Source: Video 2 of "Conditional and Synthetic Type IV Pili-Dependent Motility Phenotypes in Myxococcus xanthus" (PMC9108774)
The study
M. xanthus, a rod-shaped soil bacterium, moves on surfaces with two systems: social (S) motility, powered by extension and retraction of type IV pili, and adventurous (A) motility, which uses a separate motor. The authors study the gene sglS (MXAN_4099) and ask what it does in S-motility at different temperatures.

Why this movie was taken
It shows individual cells of a ΔsglS deletion mutant in the aglB1 background (DK1217), which lacks A-motility. The caption labels it 33°C; the text describes such cells as grown at 33°C and filmed in the first hour after transfer to 24°C, so the temperature during filming is unsure. Companion movies show the parent strain and 24°C-grown cells. Single panel, phase contrast, no fluorescent marker, 60× oil objective, cells on a 0.5% agar pad (CTT with 2 mM CaCl2). One frame every 20 s for about 1 h, clock at bottom left. The printed scale bar is 50 µm (the caption says 5 µm).

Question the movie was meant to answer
Do cells lacking SglS move under this condition, and if so how, singly or in groups?

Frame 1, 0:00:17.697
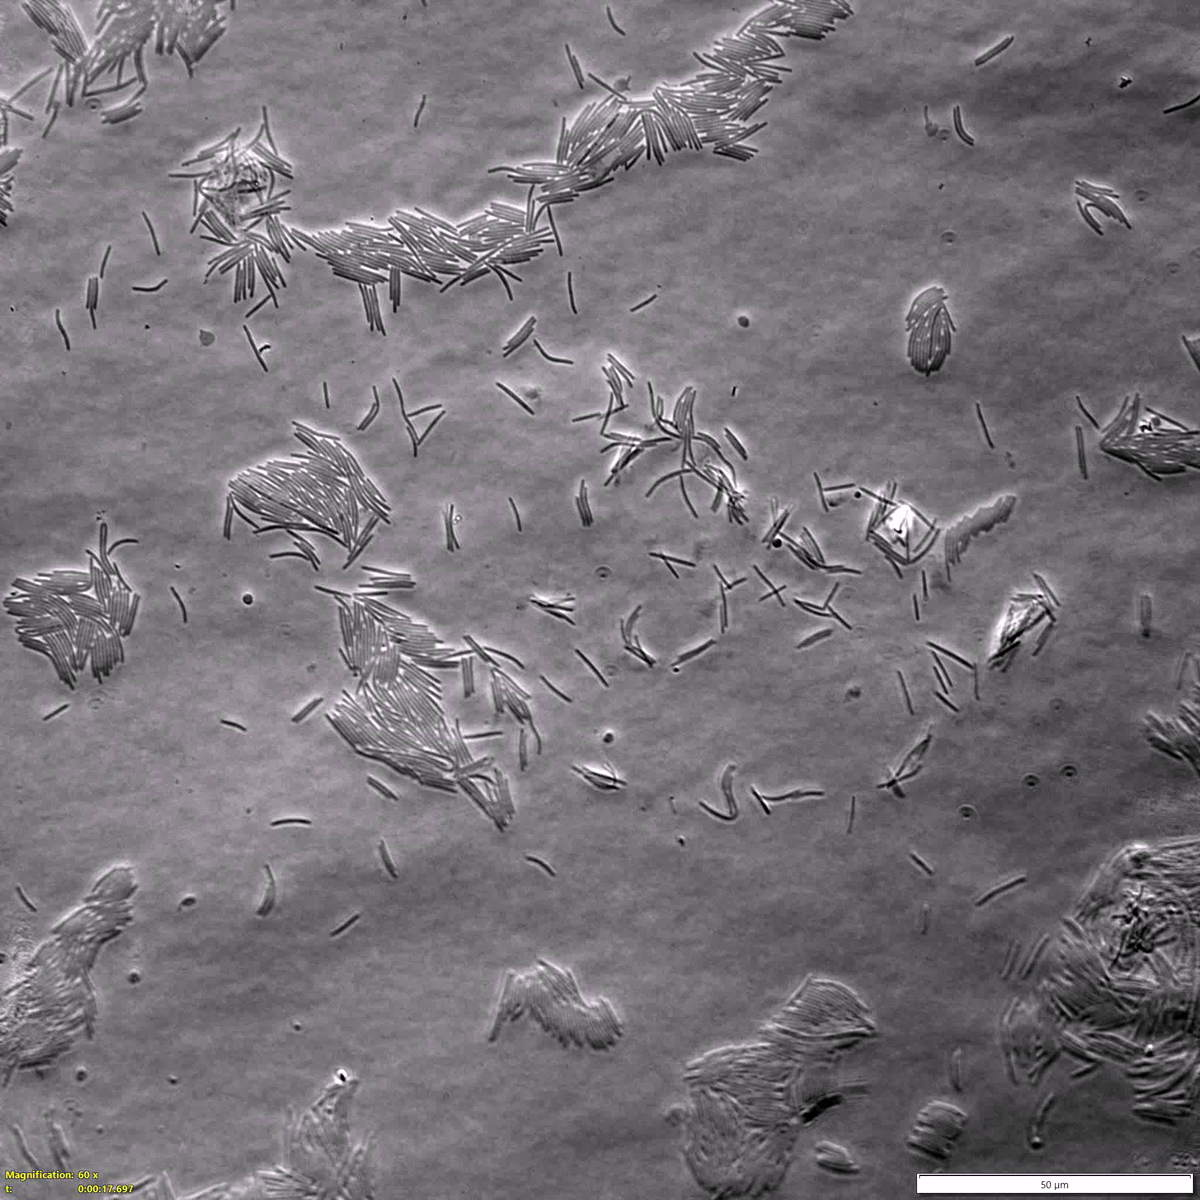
These are rod-shaped *Myxococcus xanthus* cells with only one possible engine left. The aglB1 background removes A-motility, so active travel should depend on type IV pili. From other work, these pili extend from the leading pole, attach to the substrate or to exopolysaccharide on neighbouring cells, and retract to pull the cell forward. Moving the pilus machinery to the opposite pole reverses direction. Because this S-motility usually works best between cells in contact, the movie asks whether cells lacking SglS can still move, and whether they do so alone or only in groups.

At the start, the population offers both situations. Many rods lie alone or in pairs, well away from others, while most cells lie flank to flank in rafts, including a long band and a compact oval group in the open. A few clusters are heaped, with phase-bright centres where cells probably overlap or tilt off the agar. The rods are roughly 5–8 µm long by the printed 50 µm bar, which fits this species, so the caption's 5 µm is probably an error.

The side-by-side packing shows contact, but not cohesion or movement: spotting, drying or division could also produce it. Pili are invisible here, and one frame cannot reveal motion; displacement and reversals must come from later frames.

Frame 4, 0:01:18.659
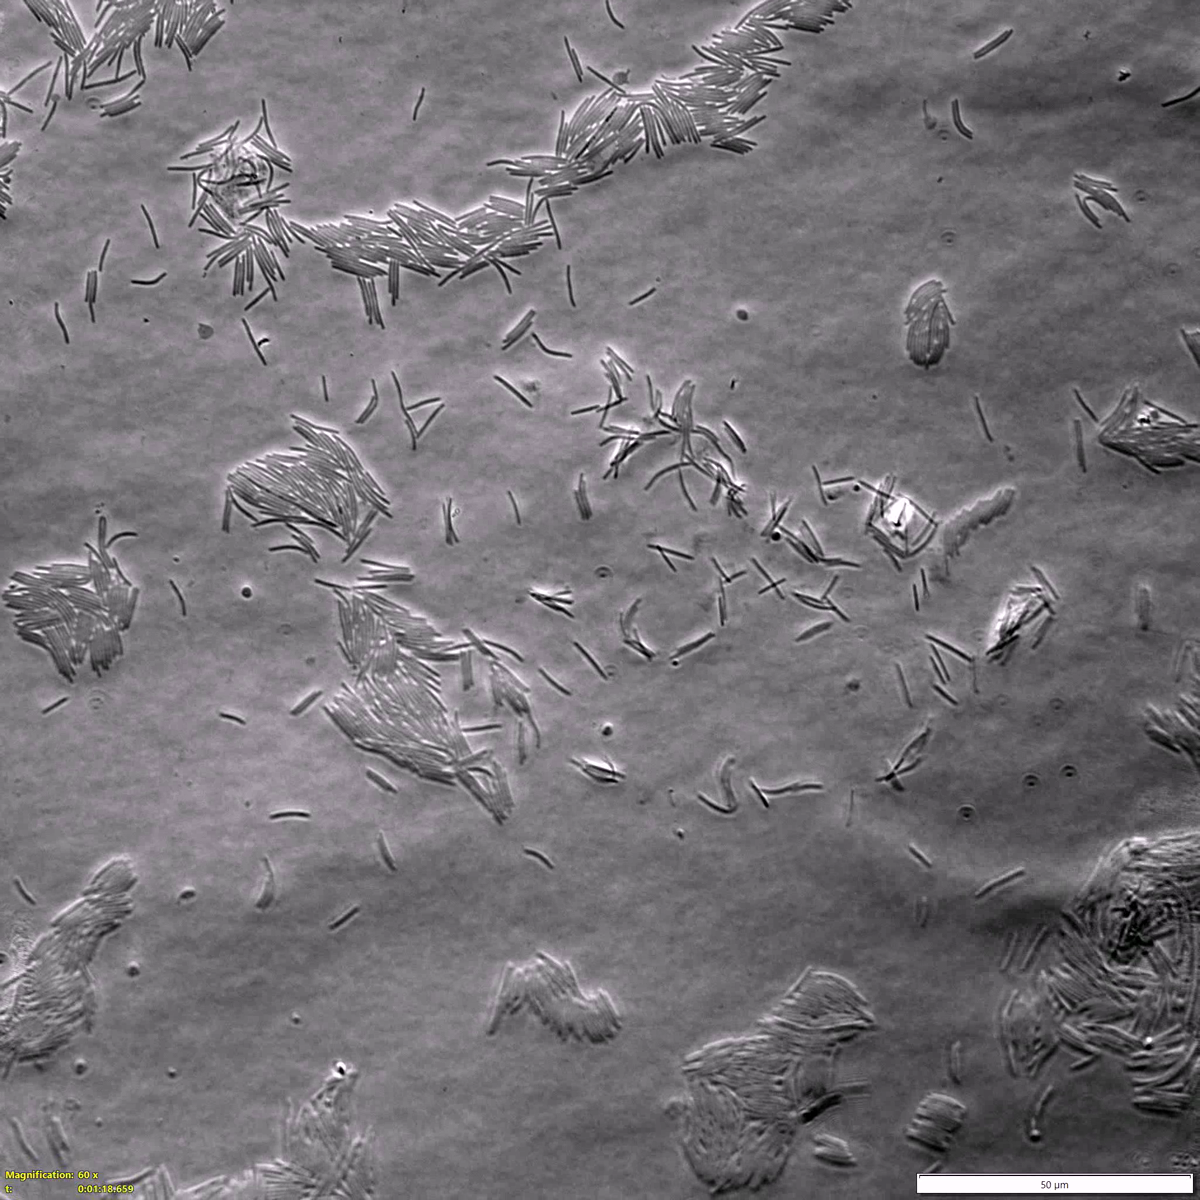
Neither the isolated ΔsglS cells nor the rafts have made visible headway in this first minute. The whole field shifts together by about 1 µm, which is stage or agar drift, and after allowing for it, lone rods, crossed pairs and the oval group keep their positions and angles relative to neighbours. The edges of the long band also hold their outline, with no cell seen leaving or joining.

In other work, S-motile cells on soft agar typically travel micrometres per minute, so sustained pilus pulling should have shown as displacement or reorientation. Contact is therefore not enough to produce visible movement here. The cells may lack working pili or pili that retract, may have too little exopolysaccharide to trigger retraction, or may simply be pausing after being spotted and changing temperature; stillness cannot separate these. Sub-micrometre or brief back-and-forth pulls could also be missed, and one minute is too short to call the mutant immobile.

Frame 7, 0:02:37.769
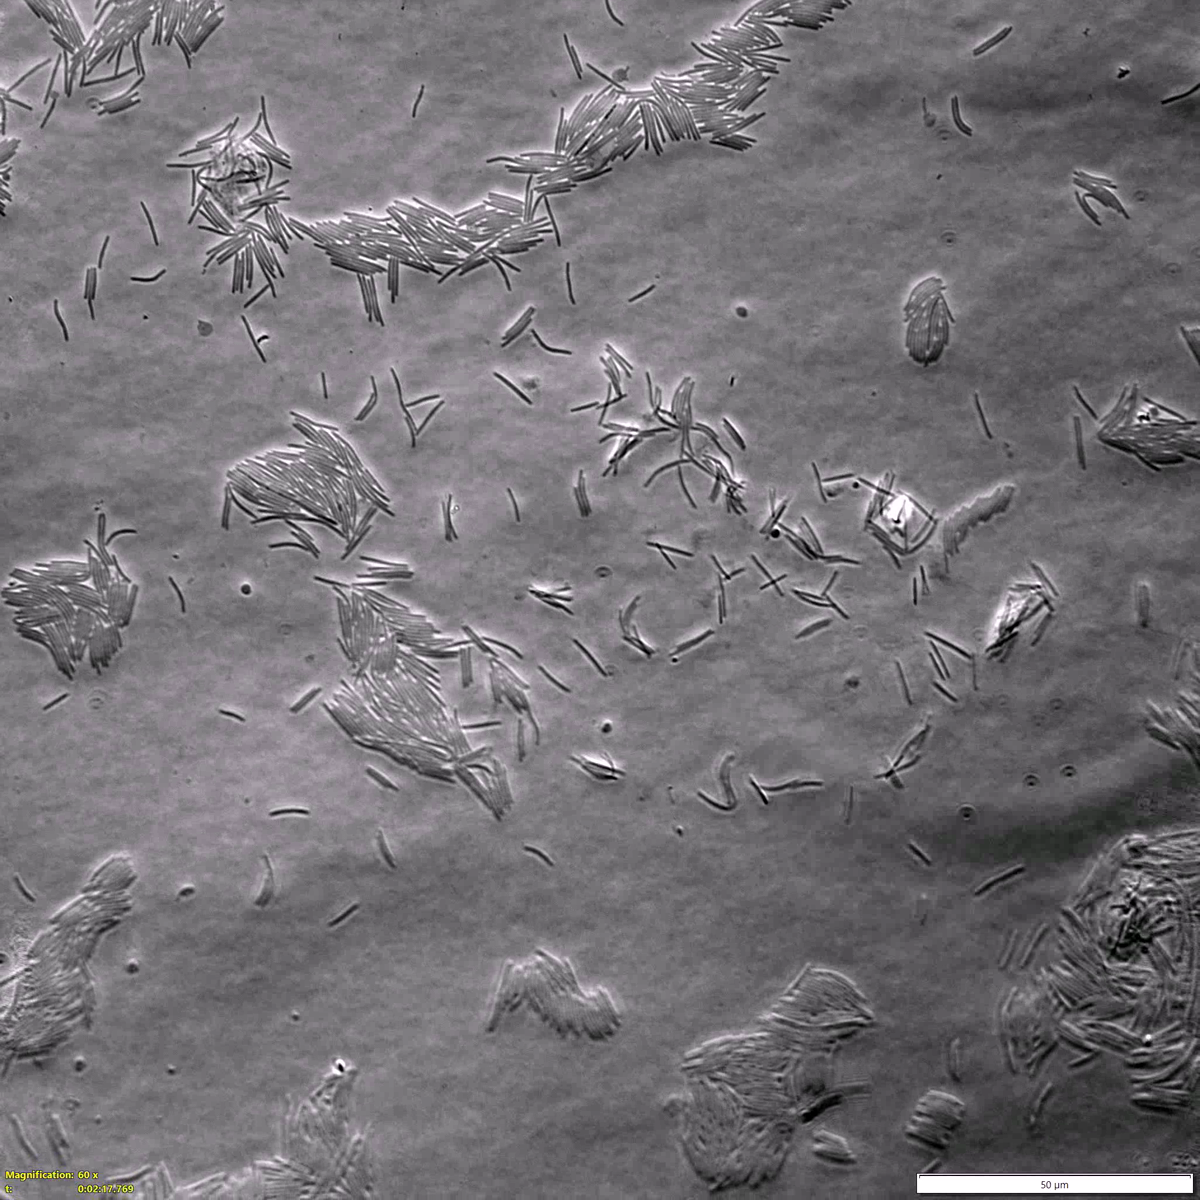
The ΔsglS cells are still not travelling, either alone or in contact, which extends the lack of headway to a little over two minutes (the frame's own clock reads 0:02:17). Isolated rods, the crossed pairs and the oval group keep their positions and angles relative to neighbours, and the rafts keep their outlines, with no cell clearly leaving or joining. The remaining shift, about half a micrometre, is shared by the whole field, so it is drift rather than pilus pulling.

The only obvious change is a dark band that travels away from the large heaped raft at roughly 14 µm per minute, probably a change in the liquid film or agar surface rather than cells or slime. Rods beneath it stay put, so they are not floating freely, though whether adhesion or surface tension holds them is unclear.

A short pause after spotting now fits a little less well, but absent pili, failed retraction, poor exopolysaccharide triggering and slow recovery from the temperature shift all remain possible.

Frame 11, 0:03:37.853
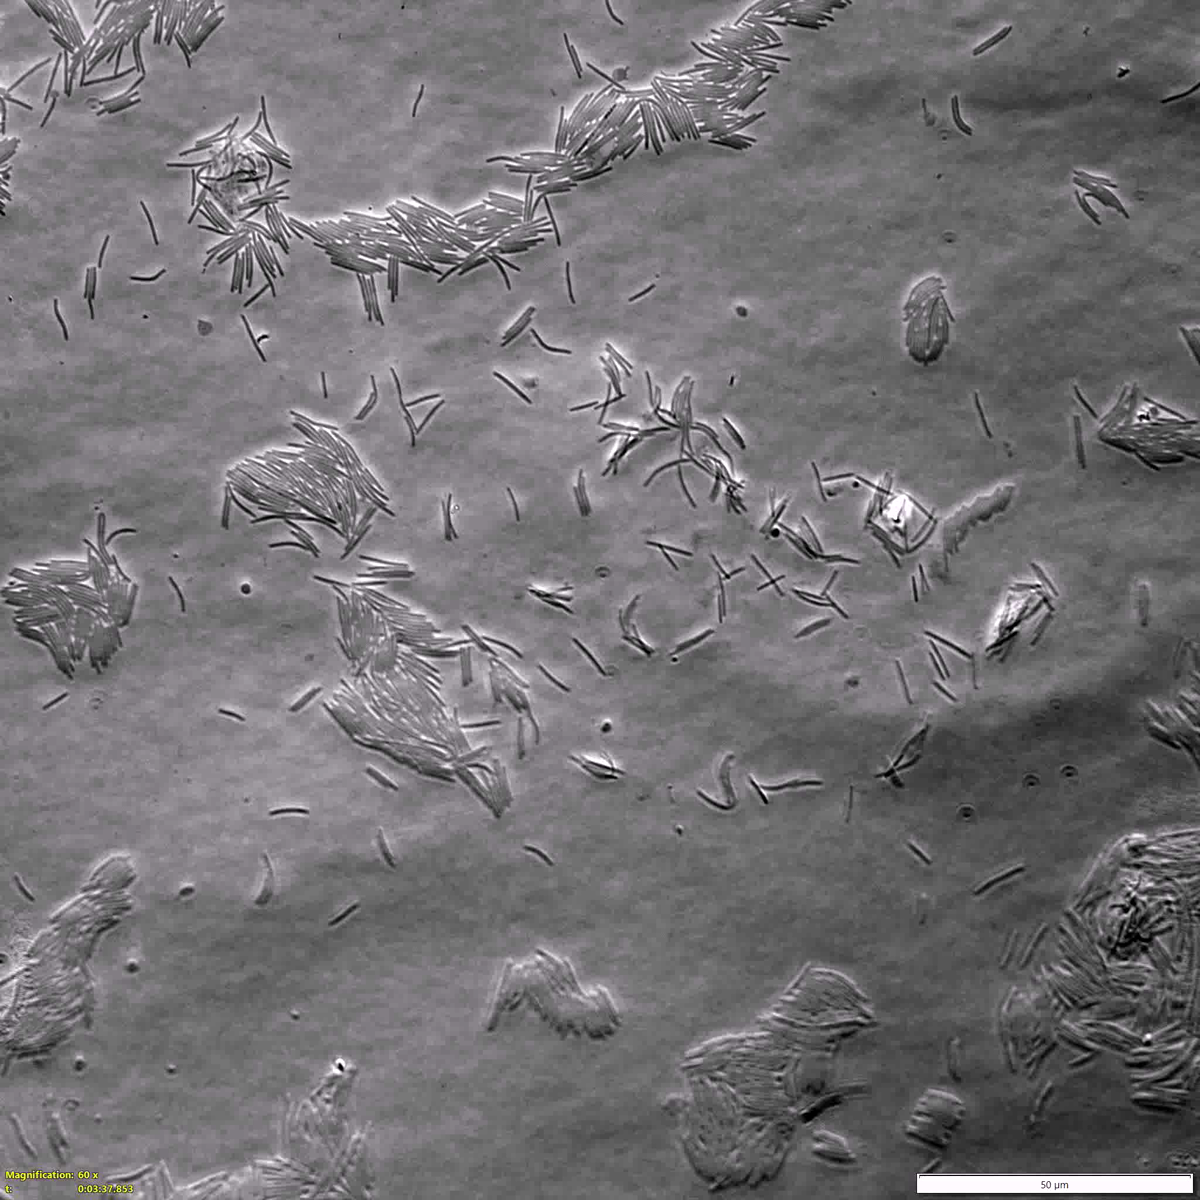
The ΔsglS cells remain in place, so neither isolated rods nor grouped cells have shown net pilus-driven travel by about 3.5 minutes. The lone rods, the crossed pairs and the oval group keep their positions and angles relative to neighbours, and the raft margins gain or lose no clear members.

The dark band has moved a further 16–18 µm away from the large heaped raft in these 80 seconds, passing a small cluster of crossed rods without visibly displacing them. Their darker look comes with the changing background, not with movement. The band is probably a shift in the liquid film or the agar–coverslip contact. If so, these cells are held well enough to resist it, by adhesion or by the thin film, but this does not show that pili are attached. Weak or failed pulling and slow recovery from the temperature shift both still fit.

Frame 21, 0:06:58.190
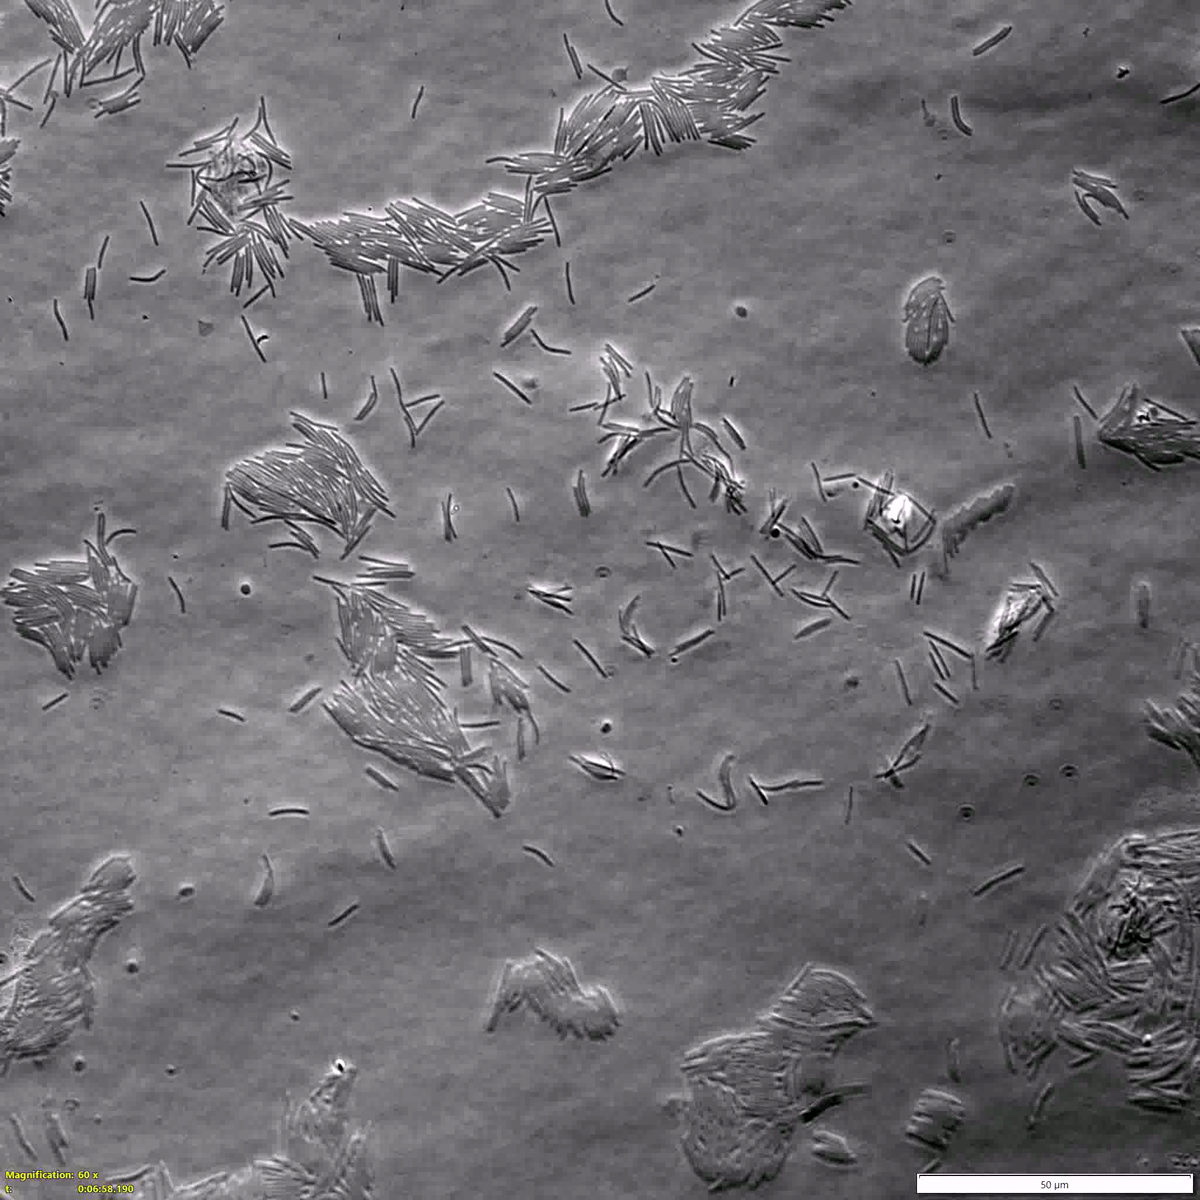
Most ΔsglS cells still make no headway, so net pilus-driven travel remains absent in isolated rods and rafts at about seven minutes. The long band, the oval group and the heaped clusters keep their outlines and neighbours, and lone rods stay put.

One crossed pair among the scattered cells is the exception. Its shorter rod jumps about 3 µm along its own long axis within a single 20 s step, just before 0:06, so that it no longer crosses its partner and the X becomes a T; it then starts to slip back. Movement along the cell axis at this speed is what a pilus pull would give. But the travelling dark band crosses the pair in the same few tens of seconds, so a passing change in the liquid film could also have dragged a loosely held rod. One jump cannot decide between them; repetition without the band would favour a motor.

A short pause after spotting is becoming less convincing, though slow recovery from the temperature change remains possible. The lack of coordinated movement in rafts shows again that contact alone is not enough here.

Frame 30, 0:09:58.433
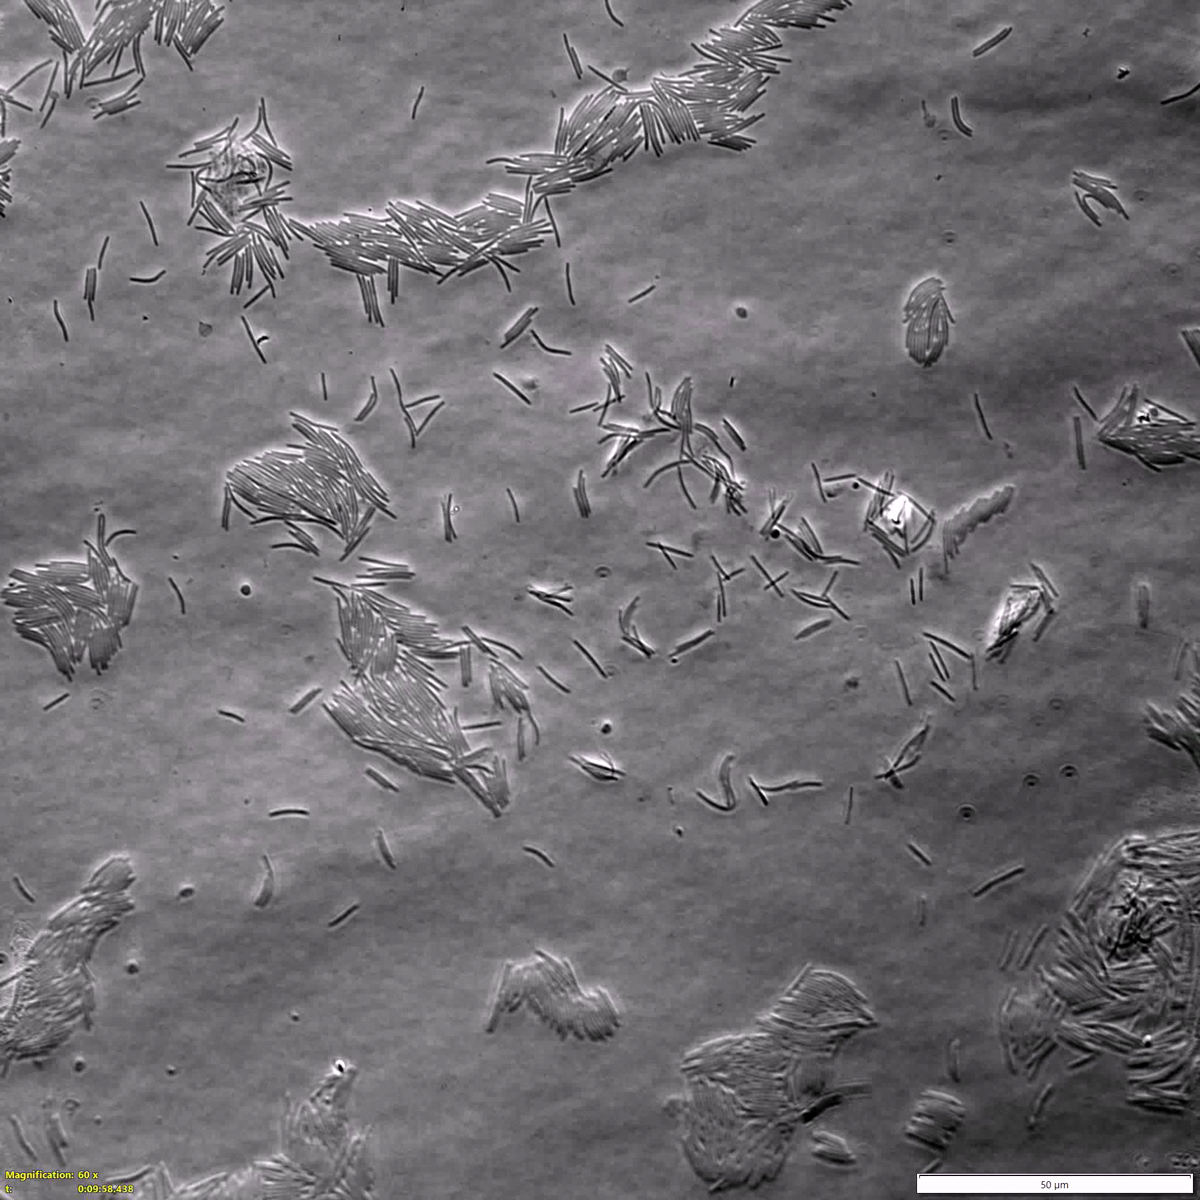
Nearly all the ΔsglS cells stay where they are, so at ten minutes neither lone rods nor rafts have made net headway, and the long band and the oval group hold their outlines. In the crossed pair flagged earlier, the rod that jumped outward creeps back along the same axis through the whole interval, recovering about 2 µm in three minutes and restoring most of the X.

The outward jump took under 20 seconds, while the return is slow and steady, and neighbouring rods stay still. Slow relaxation of a rod displaced by the liquid film would give this asymmetry; a fast pilus pull followed by weak pulling from the other pole, or by elastic recoil, would too. The dark band has by now moved 10 to 30 µm beyond the pair, so it is not driving the return.

If a motor is responsible, its output is confined to one contact so far. The widespread stillness still cannot separate missing pili from failed retraction, weak exopolysaccharide triggering or slow recovery after the temperature shift.

